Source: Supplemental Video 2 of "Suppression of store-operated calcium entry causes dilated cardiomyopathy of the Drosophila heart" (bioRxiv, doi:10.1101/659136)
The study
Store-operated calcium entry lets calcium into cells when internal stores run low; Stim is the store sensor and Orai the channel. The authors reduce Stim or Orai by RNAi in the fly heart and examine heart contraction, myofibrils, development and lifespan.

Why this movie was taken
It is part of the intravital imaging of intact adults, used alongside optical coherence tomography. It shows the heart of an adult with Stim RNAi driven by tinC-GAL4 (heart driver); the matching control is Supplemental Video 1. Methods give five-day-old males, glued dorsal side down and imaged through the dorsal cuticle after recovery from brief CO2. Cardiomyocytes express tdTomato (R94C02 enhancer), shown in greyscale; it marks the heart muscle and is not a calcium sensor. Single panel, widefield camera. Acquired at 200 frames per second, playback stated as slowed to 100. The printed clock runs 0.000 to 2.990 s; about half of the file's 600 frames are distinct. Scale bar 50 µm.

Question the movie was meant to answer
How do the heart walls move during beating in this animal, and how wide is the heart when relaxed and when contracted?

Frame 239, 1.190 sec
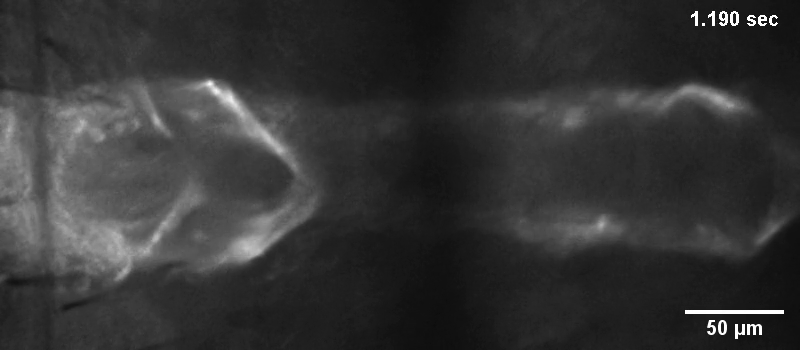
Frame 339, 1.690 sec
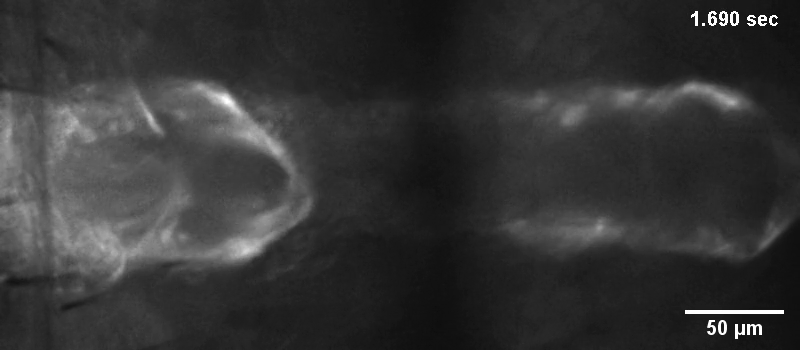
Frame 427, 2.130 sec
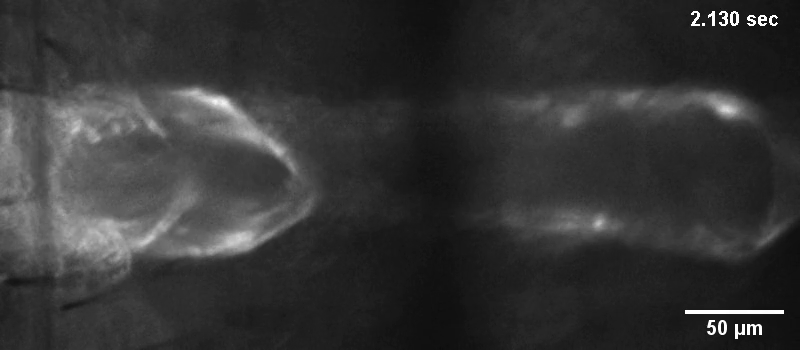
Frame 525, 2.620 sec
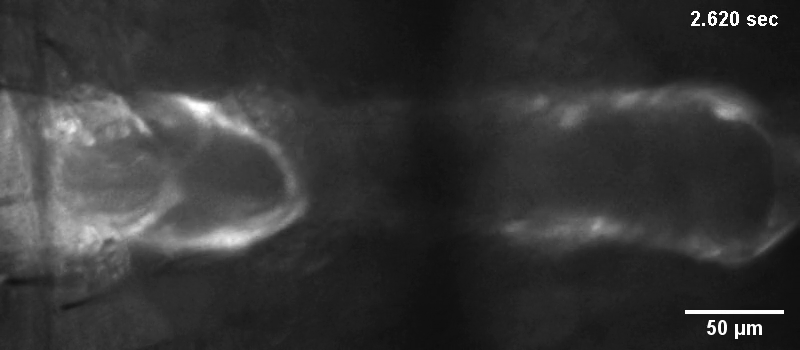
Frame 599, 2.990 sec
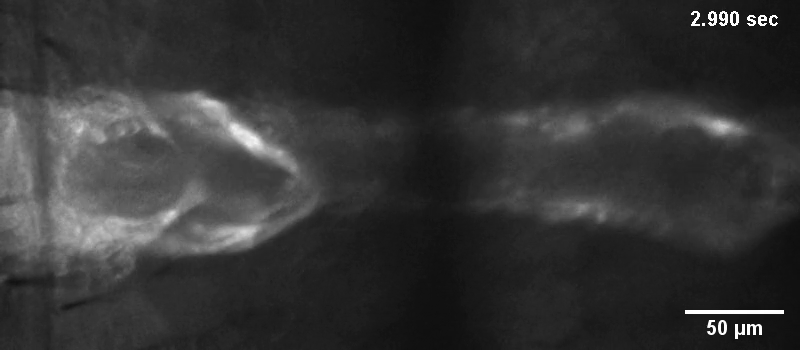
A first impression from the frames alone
Beat order reverses through a premature, partial conical beat that the other chamber barely follows. Frames and kymograph: after a long diastole and one almost normal beat, the conical wall reopens (about frame 424) and draws in again within a few frames, giving two peaks about 16 frames apart where other intervals are about 24-30 frames. The chamber beside the scale bar only sags, and from about frame 444 the conical end leads every beat. Established: adult flies reverse heartbeat direction. Inference: an early discharge of a conical pacemaker met refractory muscle, so conduction was incomplete, and this reset let the conical end capture the heart. The changeover itself is caught at 5 ms resolution, which is less commonly resolved than the reversal. The cause, and any role for reduced Stim, are unknown.

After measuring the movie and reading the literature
A fly heart pauses, half-beats, then reverses direction
In both adult flies filmed (2 of 2, one with reduced Stim and one control) the heart paused and then switched which end beats first; only the Stim fly (1 of 2) also made a clear shallow squeeze during the pause, and that squeeze did not start at the cone as first proposed.

The decisive test, calcium or voltage along the tube, cannot be run on a structural marker. The test that can be run, which part of the wall moves first, went against the first reader's conical origin.

Adult insect hearts change the end from which they beat, and adult flies do so normally (PMC11925464). Both adult movies catch such a change, 2 of 2. In the Stim RNAi animal the cone lags the right chamber in 15 of 15 measured beats and then leads in 6 of 6. The right chamber slows first, with intervals of 24-30 frames giving way to 33 and then 45. The control likewise has a 49-frame gap and then the opposite order. Footage is continuous in both, although motion resumes at the same frame number in each file, perhaps because both clips were cut around the switch (inference).

During the pause the Stim animal makes one shallow squeeze. The two cone peaks around it are 17 frames apart, against 21-30 in the 14 earlier intervals. It narrows the cone and the near part of the right chamber by about half to two-thirds of a normal beat, fading to a fifth at the far end. It exceeds the sag in 15 of 15 earlier diastoles. The control has almost nothing comparable: 0.06 of range during the pause.

Where the squeeze begins is unresolved, but it is not visibly the cone. The cone follows the right by about one frame, which fits the old order or simultaneity. The dilation that comes next does begin in the cone and reaches the right chamber 2-3 frames later.

I favour an active, incomplete contraction, at about even odds, because the cone narrows far below its previous resting width at about three-quarters of normal speed, without unusual movement of nearby tissue. Passive settling after overfilling is the main rival. Refractory block, resetting of the rhythm, and any effect of Stim are untested: there is one animal per genotype, and reversal occurs in the control without the squeeze, so the squeeze is not required.

The paper's text does not discuss direction. Supplementary Figure S3 shows single-site traces that cannot reveal it. In this animal, apparent fractional shortening at x=225 rises from 0.35 to 0.44 after the switch, with little change at x=560-600, so single-site values can depend on beat direction.

Overall: a known behaviour, well resolved, with one unexplained shallow squeeze in 1 of 2 animals.

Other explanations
(a) Passive settling after reopening overshoot (about 25%). For: near-simultaneous timing; in the control the walls rest on a plateau through the pause with dilation above it. Against: plateau 35 px narrower at x=225 than the previous resting width. Time near the trough does not discriminate.
(b) A weak last beat in the old, right-led order (about 10%). For: timing falls within the old-order range. Against: amplitude is smallest at the right, where such a beat would start.
(c) Body movement, pressure or focus (about 10%). For: near simultaneity; mosquito abdominal contractions are tied to heart direction (PMC2944847). Against: non-heart tissue at f417-440 stays within about 1 SD of its ordinary movement (0.4-0.8 px against SD 0.9; left edge up to 1.5 SD, 0.3 px). Pressure without tissue movement is not excluded.
(d) Cone-origin premature beat as first proposed (about 5%): timing is against it.
(e) Splice (below 2%): both adult files resume motion at exactly f437-438, which is suspicious, but widths are continuous, dilation starts left before right, and noise is continuous. Clips may have been trimmed to the switch (inference; recordings were 10 s).

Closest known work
Nearest opened: PMC11925464 (passages). States that adult Drosophila shows periodic retrograde flow, citing Slama 2010 and Wasserthal 2007 on reversal in Drosophila and Angioy and Pietra 1995 on its mechanism in blowfly. Same: reversal. Differs: no frame-by-frame handover in the passages read. What is left as new: one shallow, graded squeeze during the pause in 1 of 2 reversals. The cited originals were not read, so it may already be in them.
PMC2944847 (passages): mosquito heart alternates direction; retrograde waves start at the thoraco-abdominal junction. Differs: species; no transition beat in the passages read.
PMC13542457 (passages): mosquito reversals about 9 per minute; rates only.
PMC5160921 (passages): tunicate heart reverses.
PMC8623483 and PMC7324573: opened, word searches found nothing on heartbeat reversal.
From memory, untested: anterior and posterior pacemakers under neural control in adult flies (Dulcis and Levine).

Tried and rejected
Cone-first origin: timing came out against it. Splice or repeated frames: rejected. Escalating series of partial beats from f392: rejected, since an ordinary interval has the same 0.27 sag. Gross tissue movement: not above the ordinary range by more than 1.5 SD. Plateau duration and cone brightness: did not discriminate. A simple left-to-right wave after reversal: not supported, since x=470 contracts after x=720. Background drift of 0.1-0.6 px (control up to 1.4 px) occurs, mostly after the switch. Ten literature searches found no frame-level handover; older insect physiology is mostly outside the open collection.

